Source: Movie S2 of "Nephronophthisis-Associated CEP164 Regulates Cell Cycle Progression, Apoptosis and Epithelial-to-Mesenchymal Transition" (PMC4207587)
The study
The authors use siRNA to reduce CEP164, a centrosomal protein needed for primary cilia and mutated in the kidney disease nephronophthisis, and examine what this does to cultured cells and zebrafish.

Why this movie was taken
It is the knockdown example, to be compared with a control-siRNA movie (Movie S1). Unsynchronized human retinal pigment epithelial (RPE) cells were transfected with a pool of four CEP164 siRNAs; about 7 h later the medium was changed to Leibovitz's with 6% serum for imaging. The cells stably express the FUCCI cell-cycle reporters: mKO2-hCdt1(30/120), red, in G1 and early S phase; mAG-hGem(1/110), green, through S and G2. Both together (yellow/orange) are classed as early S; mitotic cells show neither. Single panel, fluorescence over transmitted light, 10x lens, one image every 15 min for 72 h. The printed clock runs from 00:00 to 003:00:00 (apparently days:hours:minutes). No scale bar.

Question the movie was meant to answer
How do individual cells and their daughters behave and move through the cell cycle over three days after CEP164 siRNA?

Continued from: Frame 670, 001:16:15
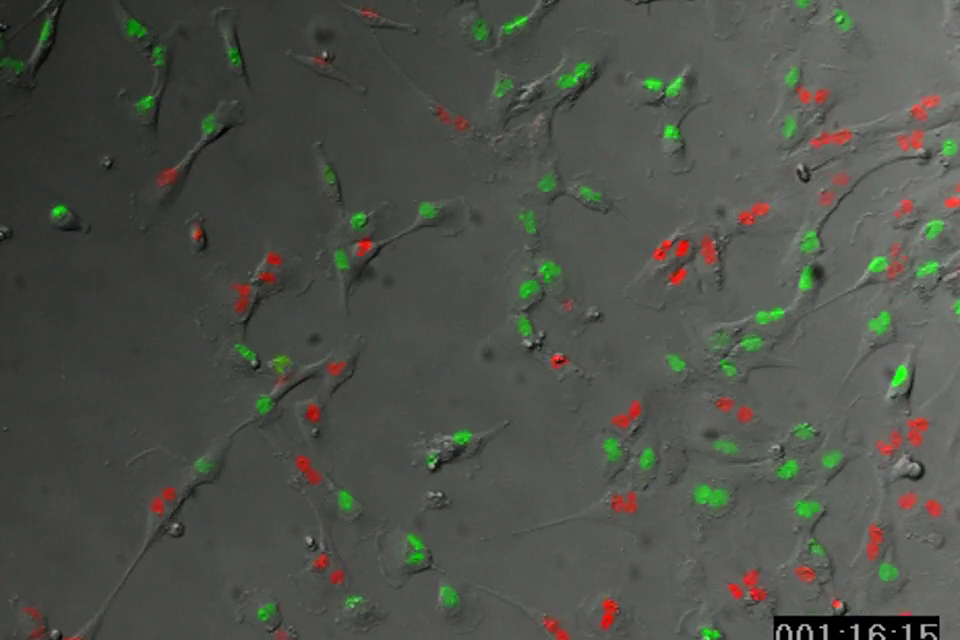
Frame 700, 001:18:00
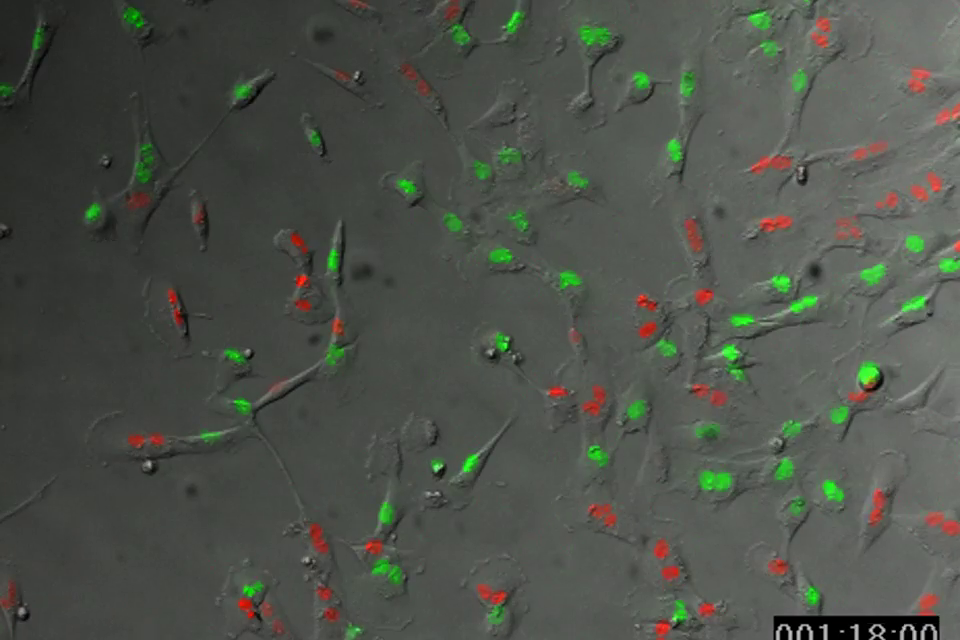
The recent divisions now look productive, as both sets of reporter-free cells re-attach. The crowded-edge daughters lose their round shape between 41 and 41.5 h, and by 42 h thin, spindle-shaped cytoplasm extends beside the crowded group, indicating spreading within about two hours. At mid-field, two grey, ruffled cells have crawled apart by 41.5 h, leaving the small round geminin-positive cell behind. This makes division far likelier than death there. Neither pair shows clear Cdt1 yet, consistent with early G1.

In the crowded region, a geminin-positive spindle cell retracts between 41.25 and 41.75 h into a smooth sphere and remains undivided at 42 h, probably in mitosis; the Cdt1 signal against it belongs to a neighbour. The field-wide geminin dip at 41.75 h reverses, so it is not destruction.

On the left, a chain of cells separates and a Cdt1-positive cell moves away, its paired nuclei still in one body. This probably reflects released contractile tension and again supports binucleation.

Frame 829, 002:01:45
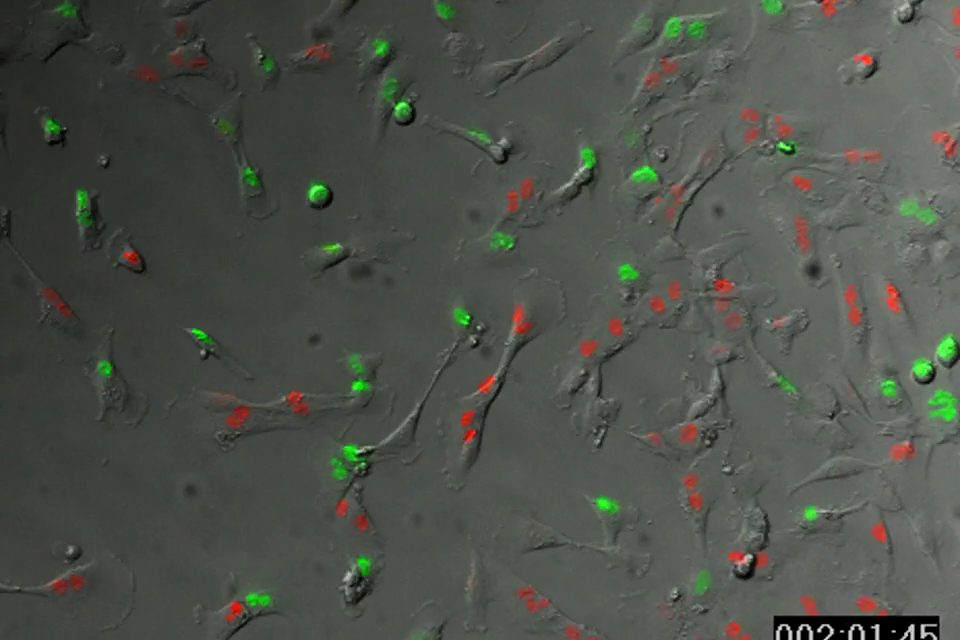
The RPE cells have moved from isolated divisions into a mitotic wave, as the cohort that began replicating around 24-27 h completes S/G2. The sphere left at 42 h is two bodies by 42.75 h, and another geminin-positive sphere beside the crowd gives way to grey bodies by about 43 h. Further cells round and are replaced by paired or lobed reporter-free bodies, among them two near-neighbours by 47.25 h. Spheres still present around 48 h, now including the sparser areas, give way to similar bodies by 50 h while fresh ones appear. APC/C-driven geminin destruction at mitotic exit explains this best, though not every pair resolves. Many products spread, so the crowded region loses geminin-positive nuclei and gains thin, unlabelled cells, probably early G1 daughters.

One dividing cell carries two closely joined geminin-positive nuclei at 44-44.25 h. It is a large sphere from 44.5 to 45.25 h, breaks into several lobes with faint geminin at 45.5 h, gathers into a grey body, and yields spreading cytoplasm by 46.5-47 h. An apparently binucleate cell can therefore enter and leave mitosis, perhaps abnormally.

S-phase entry continues: a lone cell on the left is doubly labelled at 46 h and mainly geminin-positive by 49.75 h. Many paired Cdt1-positive nuclei nevertheless persist, so most binucleate cells lag in G1. CEP164 siRNA has not broadly blocked division; daughters' later cycling is the remaining test.

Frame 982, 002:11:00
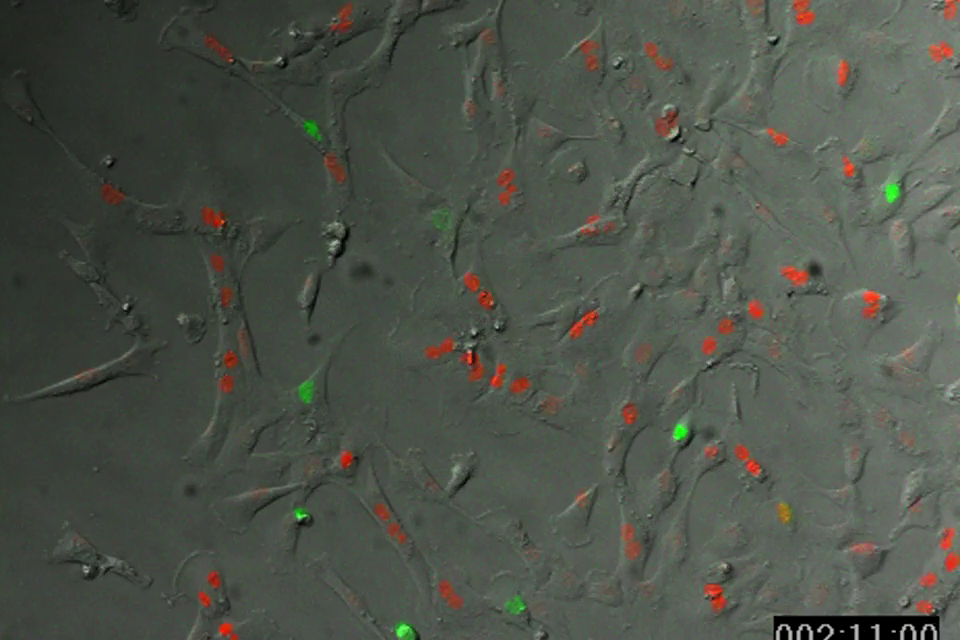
The mitotic wave is running down, and the RPE population is returning to G1. Geminin-positive cells fall from about thirty at 49.75 h to about seven by 59 h, while geminin-positive spheres keep appearing and disappearing, as expected if APC/C destroys the reporter when each cell exits mitosis. On the crowded side, a cell with lobed or multiple geminin-positive nuclei rounds from 53.75 h into an unusually large sphere. It stays round for about an hour and at 55 h is a refractile, reporter-free mass with three or more lobes. This flattens into spread cytoplasm by 56 h, which fits mitotic exit with abnormal cleavage better than death, although separate daughters cannot be counted.

Thin, spread cells fill the space, and many now show faint Cdt1 signal, probably daughters accumulating the reporter as G1 advances. This supports survival after division. S-phase entry is now sparse: one lower-right cell is doubly labelled from about 56 h and shifts toward geminin by 59 h, but its ancestry is unknown.

The brightest Cdt1 signal remains in closely paired nuclei, so many binucleate cells stay in G1. Tetraploidy itself need not cause this: human fibroblasts made binucleate with little damage do cycle, and associated damage has been proposed as the cause of arrest [PMC554097]. The multinucleate mitosis here likewise shows that the block is incomplete. Whether the daughters re-enter S phase needs later frames.

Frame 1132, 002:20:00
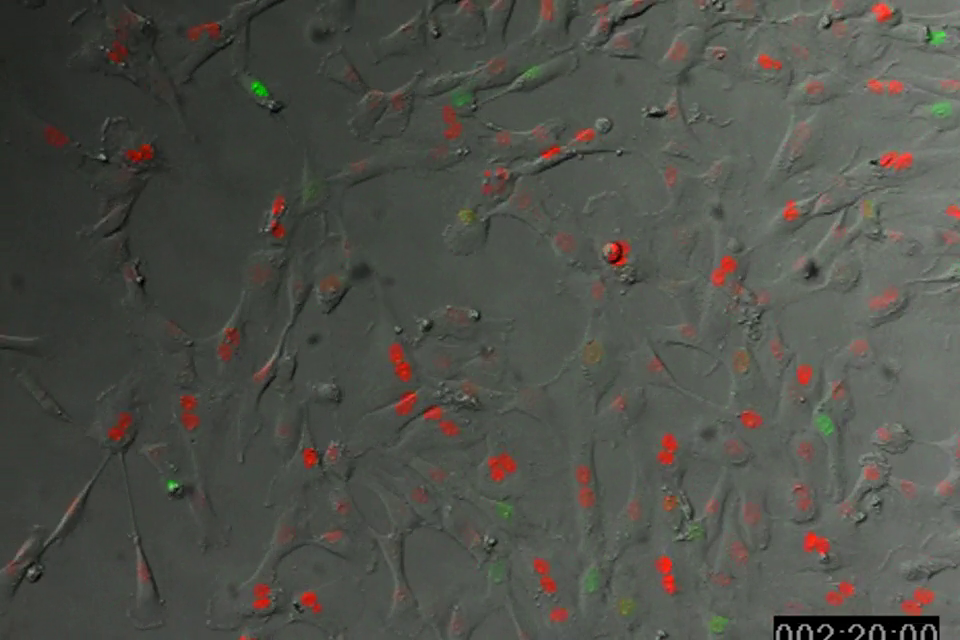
The RPE population is starting a second round of replication, apparently in cells born from the recent divisions. After a low near 60-62 h, with only four or so geminin-positive nuclei, weak geminin and doubly labelled nuclei appear increasingly from about 64-66 h, mostly single nuclei among the thin, spread cells. One right-hand cell goes from faint double labelling at 61.5 h to mainly geminin by 65.5 h, as Cdt1-fragment destruction predicts. Coming roughly 15-20 h after the mitotic wave, this probably means that some daughters have completed G1, although I cannot trace lineages.

Late members of the first cohort still finish. A left-hand geminin-positive cell rounds from about 65 h, is a smooth sphere at 65.5-66 h and is two reporter-free bodies at 66.25 h that begin to spread by 67 h, a clear division without long arrest.

Paired nuclei keep strong Cdt1 signal, so most presumed binucleate cells remain behind. Mid-field, a cell without geminin breaks into many blebs at 66.5-66.75 h, then becomes a smooth sphere that comes to overlie a spread, Cdt1-positive binucleate cell by 68 h. Blebbing without geminin suggests apoptosis rather than mitosis, though no death marker confirms it; the bright Cdt1 beneath belongs to the living neighbour.

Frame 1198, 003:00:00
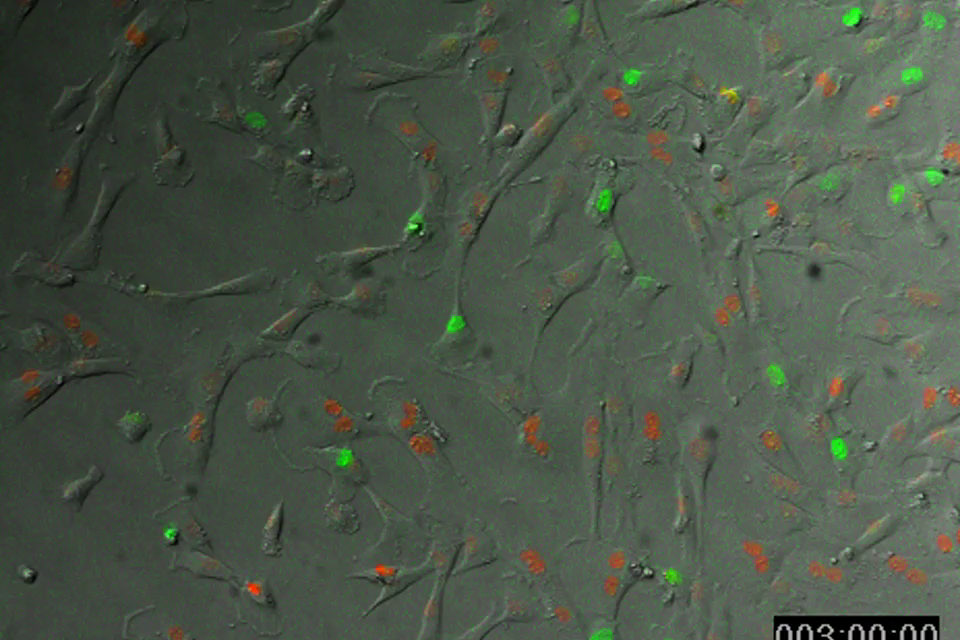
The second round of replication is advancing, with more RPE cells committed to S phase as recording ends. On the crowded right side, a doubly labelled nucleus beside a Cdt1-positive one becomes mainly geminin-positive by 70.5-70.75 h and stays so, while its neighbour keeps Cdt1. This local switch indicates real Cdt1-fragment destruction; the field-wide signal shift makes absolute brightness unreliable. About seventeen nuclei now carry mainly geminin, many in single, well-spread cells that are probably daughters of the first divisions.

At upper left, a geminin-positive cell is a sphere at 70-70.25 h and two round geminin-positive bodies at 70.5 h. They lose the reporter by 70.75 h and become ruffled, so this is a division and mitosis still proceeds three days after transfection. Mid-field, the rounded body lying on a binucleate Cdt1-positive cell turns rough by 69 h and does not re-spread, supporting death, while the nuclear pair beneath it moves on in one spread cell.

Most paired nuclei still remain in G1. CEP164 siRNA thus permits division and probable daughter re-entry here. The control grows to a crowded layer in the same time with no comparable early delay and no excess of paired nuclei, but its different starting state prevents a direct measure of slowing.

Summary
Cell-cycle position follows from timed protein destruction: Cdt1 fragment accumulates in G1 and is degraded in S phase, while geminin fragment persists through S/G2 until APC/C removes it around mitotic exit. RPE cells began round and mostly Cdt1-positive or weakly labelled, with only about three in S/G2, then attached and spread from about 4-5 h. One of those cells divided at 7 h. Many Cdt1-positive nuclei lay in pairs within one body by 12-14 h. Scattered S-phase entries preceded a broad, loosely synchronised wave at about 20-30 h. Members of the geminin-positive population divided singly at 28.75, 33.75, 35.75 and 39.25-40 h, then in a mitotic wave from about 42.5 h to beyond 54 h. In followed cells, rounding to geminin loss took about an hour, and reporter-free daughters usually re-spread within about two hours. Geminin-positive cells fell from above fifty to four near 60 h while thin cells with faint Cdt1 spread through the field. From about 64-66 h geminin reappeared, mostly in single nuclei, reaching about seventeen cells by 72 h. Many paired nuclei stayed Cdt1-positive.

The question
Partly answered. After CEP164 siRNA, many cells entered S phase and many completed mitosis, with daughters that re-spread. Renewed S-phase entry at 64-72 h suggests some daughters cycle again, but I could not trace lineages. The mitoses I followed showed no prolonged arrest. The control-siRNA movie starts with spread cells, about fifty of them geminin-positive, shows no such waves, divides throughout and becomes crowded. The knockdown culture is thus delayed and G1-rich relative to it, but it also starts rounded, so attachment or plating differences cannot be separated from CEP164 loss. Death is probable in a few cells, such as one that blebs without geminin at 66.5 h, but no death marker confirms it. Neither movie shows protein level, so dividing cells may have retained CEP164.

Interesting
At 42 h about two thirds of Cdt1-positive nuclei were closely paired, roughly three times the chance level; the control had no excess. Pairs shared one body through contraction and re-spreading. They predate the replication wave, so most did not arise from divisions seen here. Many stayed in G1, yet some entered S phase, and cells with joined or lobed nuclei passed through mitosis at 44.5-46.5 and 53.75-56 h, leaving multi-lobed products. Tetraploidy itself need not block cycling [PMC554097], so damage may hold the others. Confidence is high for binucleation, low for cause. Imaging from before transfection, membrane and DNA labels, and siRNA-resistant CEP164 rescue would test this.

The population gained geminin (half-maximal, counting doubly labelled cells) at about 24 h and lost it at about 50 h, some 26 h apart. S and G2 together averaged about 14 h in a human line reported to resemble RPE [PMC5077699]. Replication stress, delayed G2 or recovery from transfection could explain it. Confidence is moderate for the interval, low for a CEP164 effect. Single-cell tracking, EdU, γH2AX and rescue would separate these.

Some geminin-positive cells rounded and re-spread undivided (27-30, 31.5-32.25 and 37-40.25 h), probably through contraction or weakened adhesion. I am confident of the behaviour, not its mechanism. Live actin and focal-adhesion markers, with myosin inhibition, would test it.

